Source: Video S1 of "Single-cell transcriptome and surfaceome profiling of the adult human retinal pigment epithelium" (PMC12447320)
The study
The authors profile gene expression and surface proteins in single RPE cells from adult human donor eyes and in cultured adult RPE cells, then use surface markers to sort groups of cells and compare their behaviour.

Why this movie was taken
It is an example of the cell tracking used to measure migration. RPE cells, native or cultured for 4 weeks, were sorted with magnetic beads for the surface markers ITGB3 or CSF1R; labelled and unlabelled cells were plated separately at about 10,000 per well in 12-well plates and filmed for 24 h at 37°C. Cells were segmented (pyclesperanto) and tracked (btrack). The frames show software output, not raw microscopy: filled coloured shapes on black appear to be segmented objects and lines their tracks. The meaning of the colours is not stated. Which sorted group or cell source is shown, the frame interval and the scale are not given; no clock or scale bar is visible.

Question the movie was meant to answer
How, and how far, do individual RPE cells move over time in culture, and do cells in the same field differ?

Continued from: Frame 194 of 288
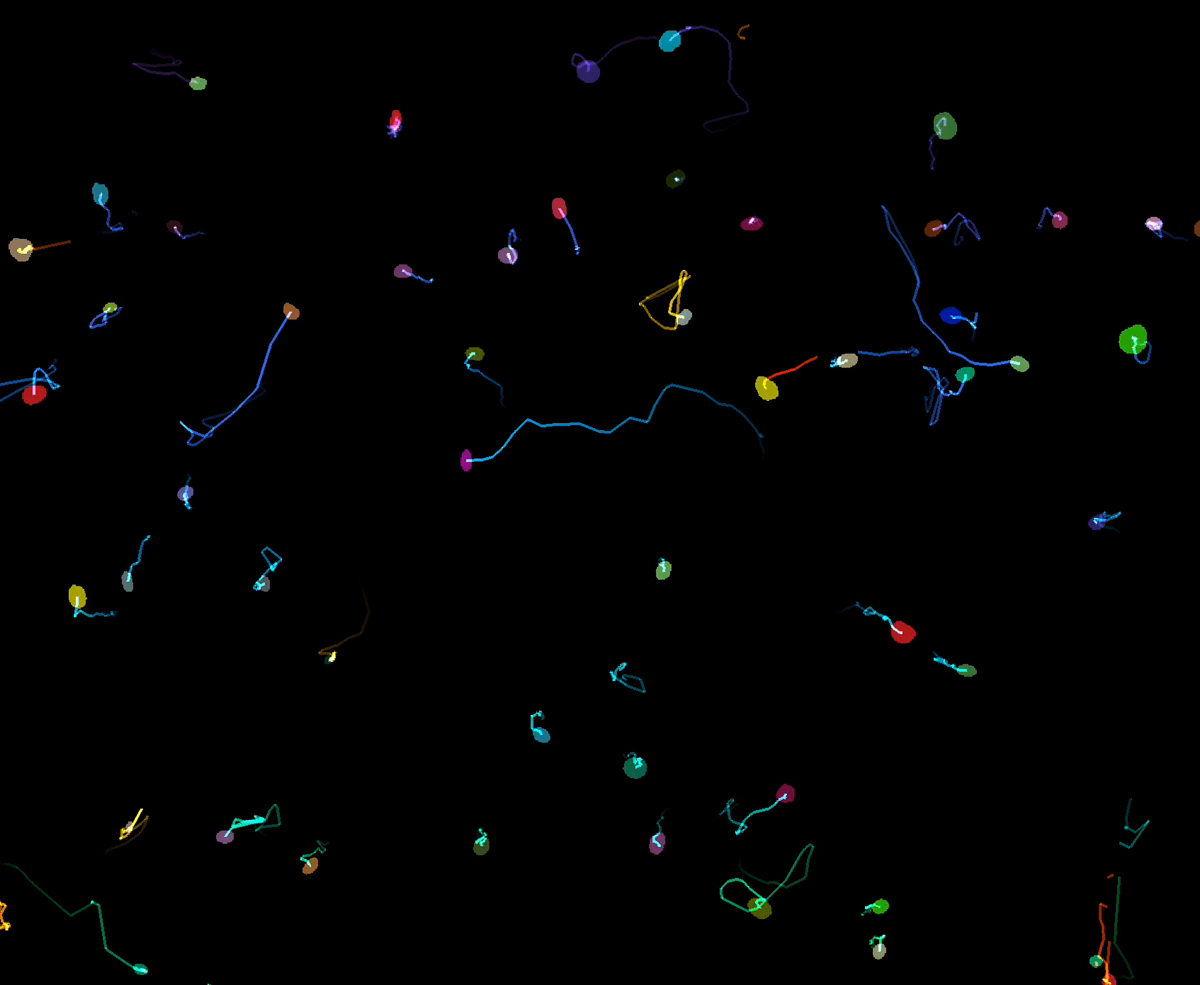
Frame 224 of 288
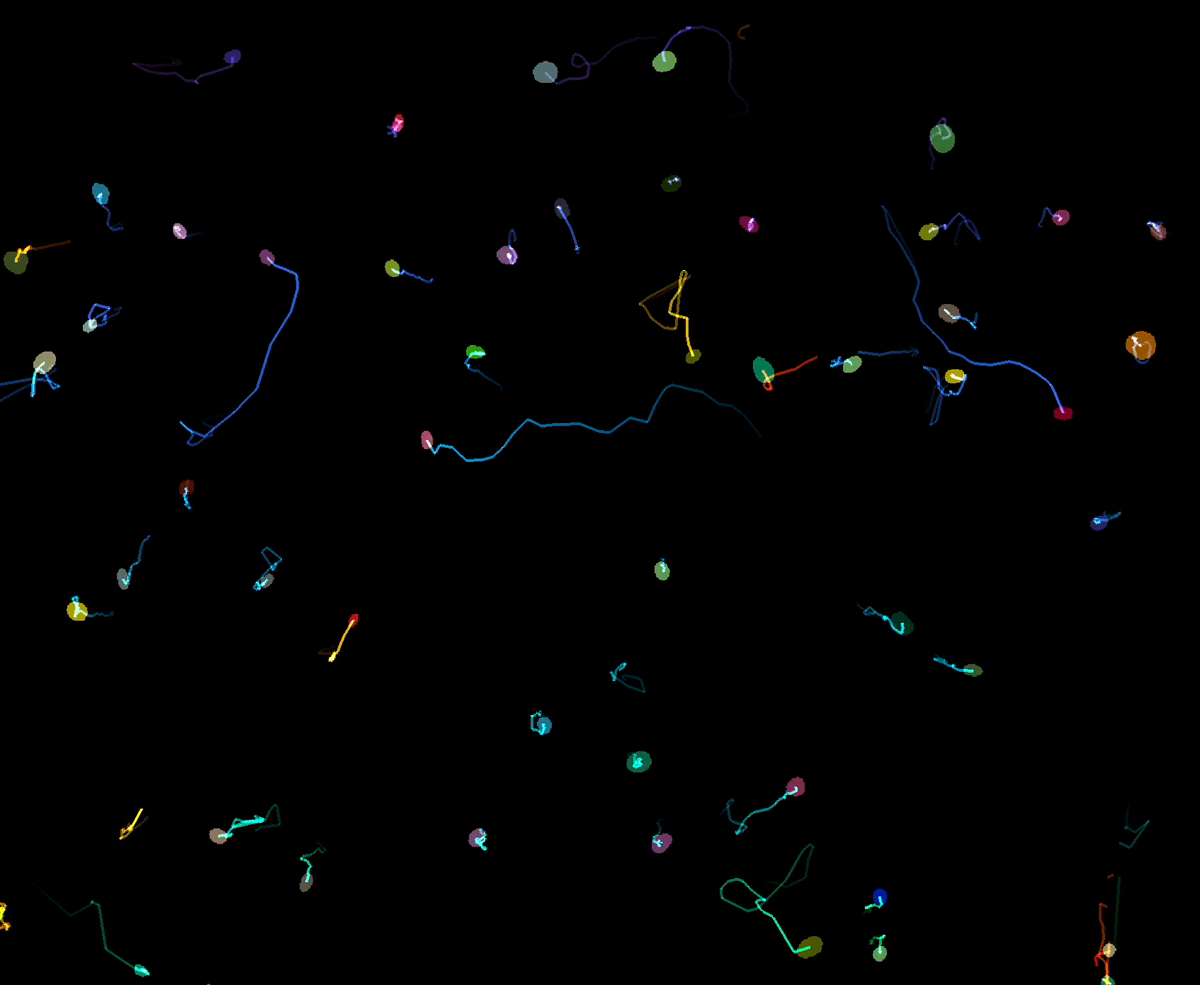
Resting RPE cells are becoming motile again, while the strongest runners slow and steer. The lower looping cell rests at its closed circle for the first half of the interval, then bolts about two body lengths on a new heading and bends again, so its one-sided turning bias was temporary. A small resting cell left of centre runs back roughly the way it had come, and the cell circling near the centre leaves its old ground. None has a tracked neighbour beside it, which favours spontaneous rebuilding of a Rac-driven front, though unseen contacts or matrix could contribute.

The left runner comes back to within about a body length of where it stood in the first frame, then passes beyond its old path and turns aside, so any matrix footprint no longer guides it. The right-hand runner curves without stopping, while the central cell stalls and zigzags.

Old track segments are vanishing, so tracks show only recent history and the drawn length understates how far the most active cells have travelled. Most other cells barely move.

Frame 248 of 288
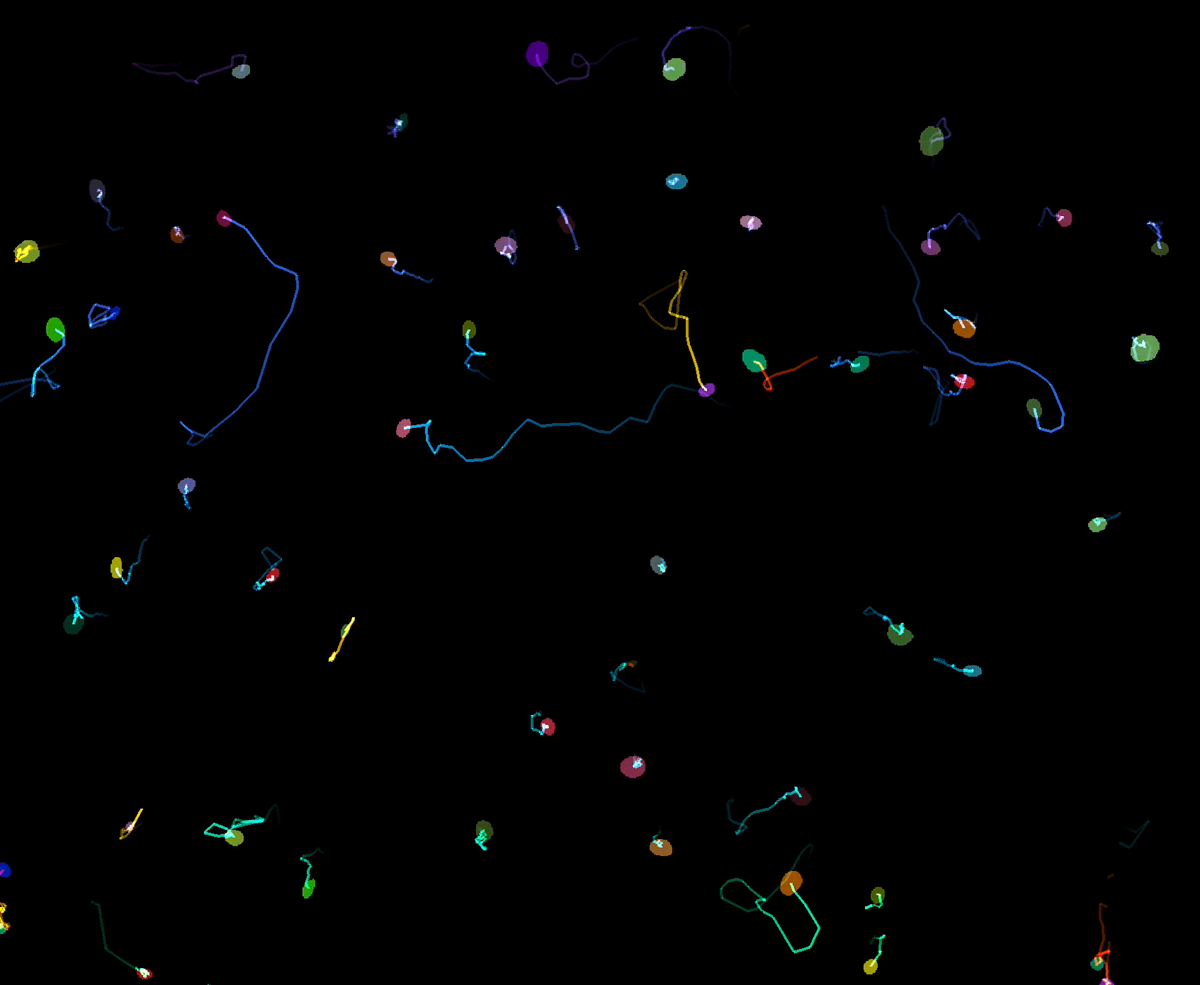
The RPE cells' runs are ending and restarting on different schedules. The central cell creeps through most of the interval, then jumps about a body length leftward, its earlier heading. It may have kept a weak polarity bias through the stall, though a chance choice of direction is equally possible. The left runner crawls steadily, then stops. The right-hand runner slows as it rounds a tight U-turn, so its front probably swung around rather than rebuilding at the rear.

The lower looping cell also turns without stopping and heads back toward its old circle, so the turning bias I called temporary is better described as intermittent. Just right of centre, the formerly circling cell slows as it reaches the central cell's old route. Deposited matrix could slow it, but it does not follow that route, and coincidence is likely. A narrow-tracked cell left of centre reverses late along its own path. Most others still shift little.

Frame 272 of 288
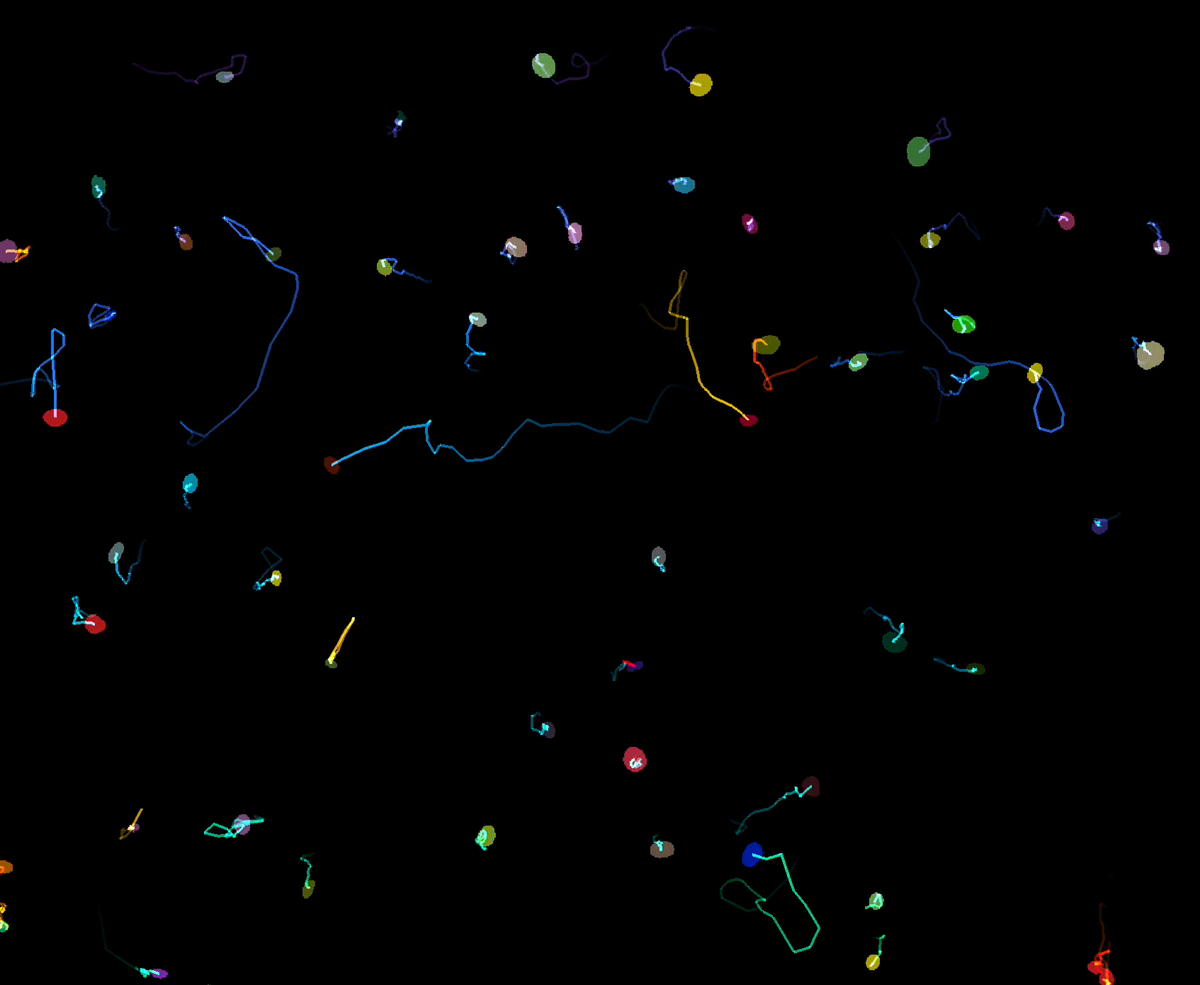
Two resting RPE cells on the left reverse polarity after staying almost still through the first third of the interval. The left runner heads back close beside its outbound path, while the larger cell near the left edge bolts more than three body lengths, crossing and then passing its old track. Both probably rebuilt a Rac-driven front at the former rear, but only the runner's route would fit guidance by a matrix footprint. The larger cell's mask turns broadside to travel, perhaps beneath a broad lamellipodium that segmentation does not show.

The formerly circling cell, having reached the central cell's old route, turns onto it and runs along it backward. For more than two body lengths its centre overlies that path almost exactly, though the central cell passed more than 30 recorded positions earlier, about 15 h if the film spans 24 h evenly. A lasting cue on the substrate, such as deposited matrix or a groove, would explain this better than contact, but a coincidence in one cell cannot be excluded.

The central cell regains sustained leftward motion, strengthening the idea that weak polarity survived its stall. The right-hand runner closes its U-turn onto its own path, and the lower looper pauses, then veers off. Most others still shift little.

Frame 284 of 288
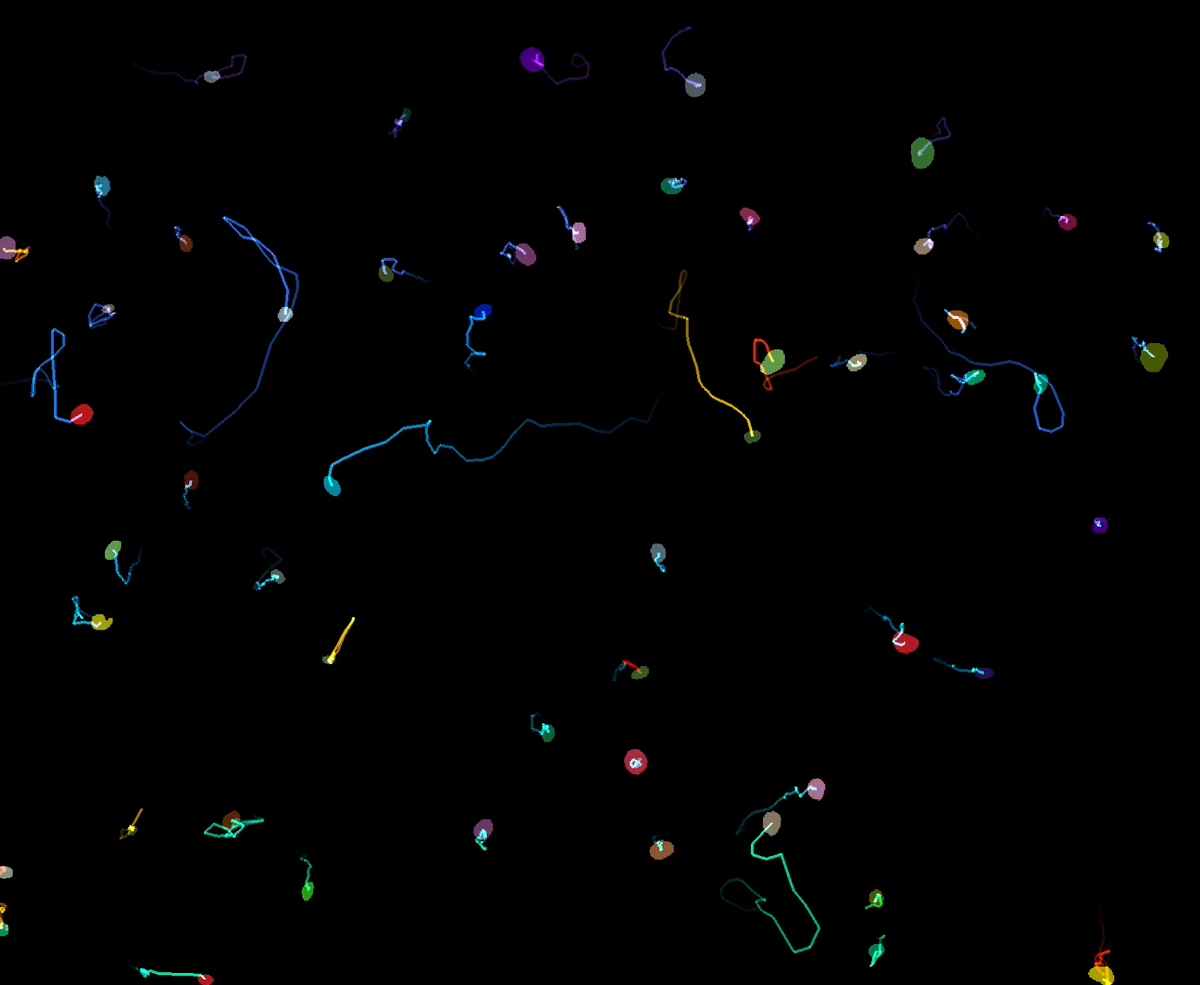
The fastest RPE cells are changing direction or slowing, and a resting one takes over. The central cell abandons its leftward heading, turns nearly at right angles and creeps, so any polarity bias that survived its stall has now been overridden. The larger left cell also turns sharply and slows. It now travels along its long axis, so the earlier broadside posture was brief. Probably one end of a wide front won out.

The left runner keeps retreating, but cuts inside its outbound bend before rejoining the old path. A matrix footprint could therefore be at most a loose guide, and a persistent rearward polarity may suffice. The formerly circling cell is tighter: it turns downward where the central cell's old route bends, staying within about a third of a body length of it, which favours a substrate cue there.

A resting cell at the lower left bolts nearly three body lengths in one recorded step, then stops, with no tracked neighbour beside it. The lower looper turns again, now toward a neighbour it has not reached. The right-hand runner almost stalls.

Most others barely move, so cells in this field still differ greatly in distance, although the active ones clearly run in bouts.

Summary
Adult RPE cells, which form a nearly immobile epithelium in the eye, lived here as mostly isolated individuals and migrated without a shared direction. In other cells, crawling needs Rac-driven protrusion, integrin adhesion and myosin-driven rear release; none was labelled here. The 288 frames hold only 48 different recorded positions, each shown for about six frames. If they span the stated 24 h evenly, steps are about 30 min apart, frame 110 is about 9 h and frame 248 about 21 h. Protrusion or pauses within a step are invisible.

By frame 110 a minority had run many body lengths, reversed or shuttled, while most stayed near their starting points. By frame 170 the central cell had travelled far leftward; it zigzagged and crept around frames 206-242, resumed, then turned by frame 284. The left runner ran out by about frame 56, stayed near the far end until about 170, retraced its path to its starting position by 200, went beyond it by 248, then reversed again. The lower looper closed a circle by 170, rested, and ran again by 218. Repeated pausing and turning suggest that polarity was lost and rebuilt or steered, probably internally in most cases, since neighbours were usually distant. Cells formed no epithelial sheet and none clearly divided, although one pair near the lower right edge stayed associated after contact.

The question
The movie answers it partly. It clearly shows that cells in one field differ: by frame 284 the central cell lies about 24 body lengths from its frame 1 position, while many cells lie within one to three. Cells move in bouts of running, resting, turning and reversing (frames 110, 170, 248, 284). Path length and displacement diverge: the central cell, left runner and lower looper each cover roughly 35-40 body lengths, yet at 284 the last two are only about one to two body lengths from where they began. Absolute speeds are unavailable without scale and a stated frame interval, and lost or swapped tracks bias distances. The movie cannot show whether ITGB3, CSF1R or cell source explains the differences, because the sorted group is not identified.

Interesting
1. Resting cells start running and runners stop (frames 170, 248, 284), so motility is at least partly a switchable state. I am confident of the switching, but unsure whether the persistently slow cells are a separate type. Longer tracking with a live Rac reporter, then staining the same cells for ITGB3 and CSF1R, could separate state from type.

2. Some cells return along old paths. The left runner retraces its own (frames 170-200), and the formerly circling cell follows the central cell's route backward for over three body lengths (frames 254-284), long after that cell passed. MDCK cells leave fibronectin and laminin footprints that guide later movement (PMC8257581), so deposited matrix is plausible, but a groove, chance or simple reversal could suffice; the left runner later cut a bend. Confidence in guidance is low to moderate. Imaging labelled fibronectin or laminin, blocking integrins, and comparing retracing with simulated random reversals would test it.

3. Contact has different outcomes. Two larger cells apparently crossed a smaller neighbour and emerged on the far side (by 74, and by 140 with separation by 170), suggesting weak contact inhibition. A resting cell near the lower right edge instead set off behind the runner that touched it (frames 80-122), and the two repeatedly touched again later. Confidence is moderate to low, because tracks break when masks merge. Phase contrast with membrane and cadherin labels, over many collisions, would test it.

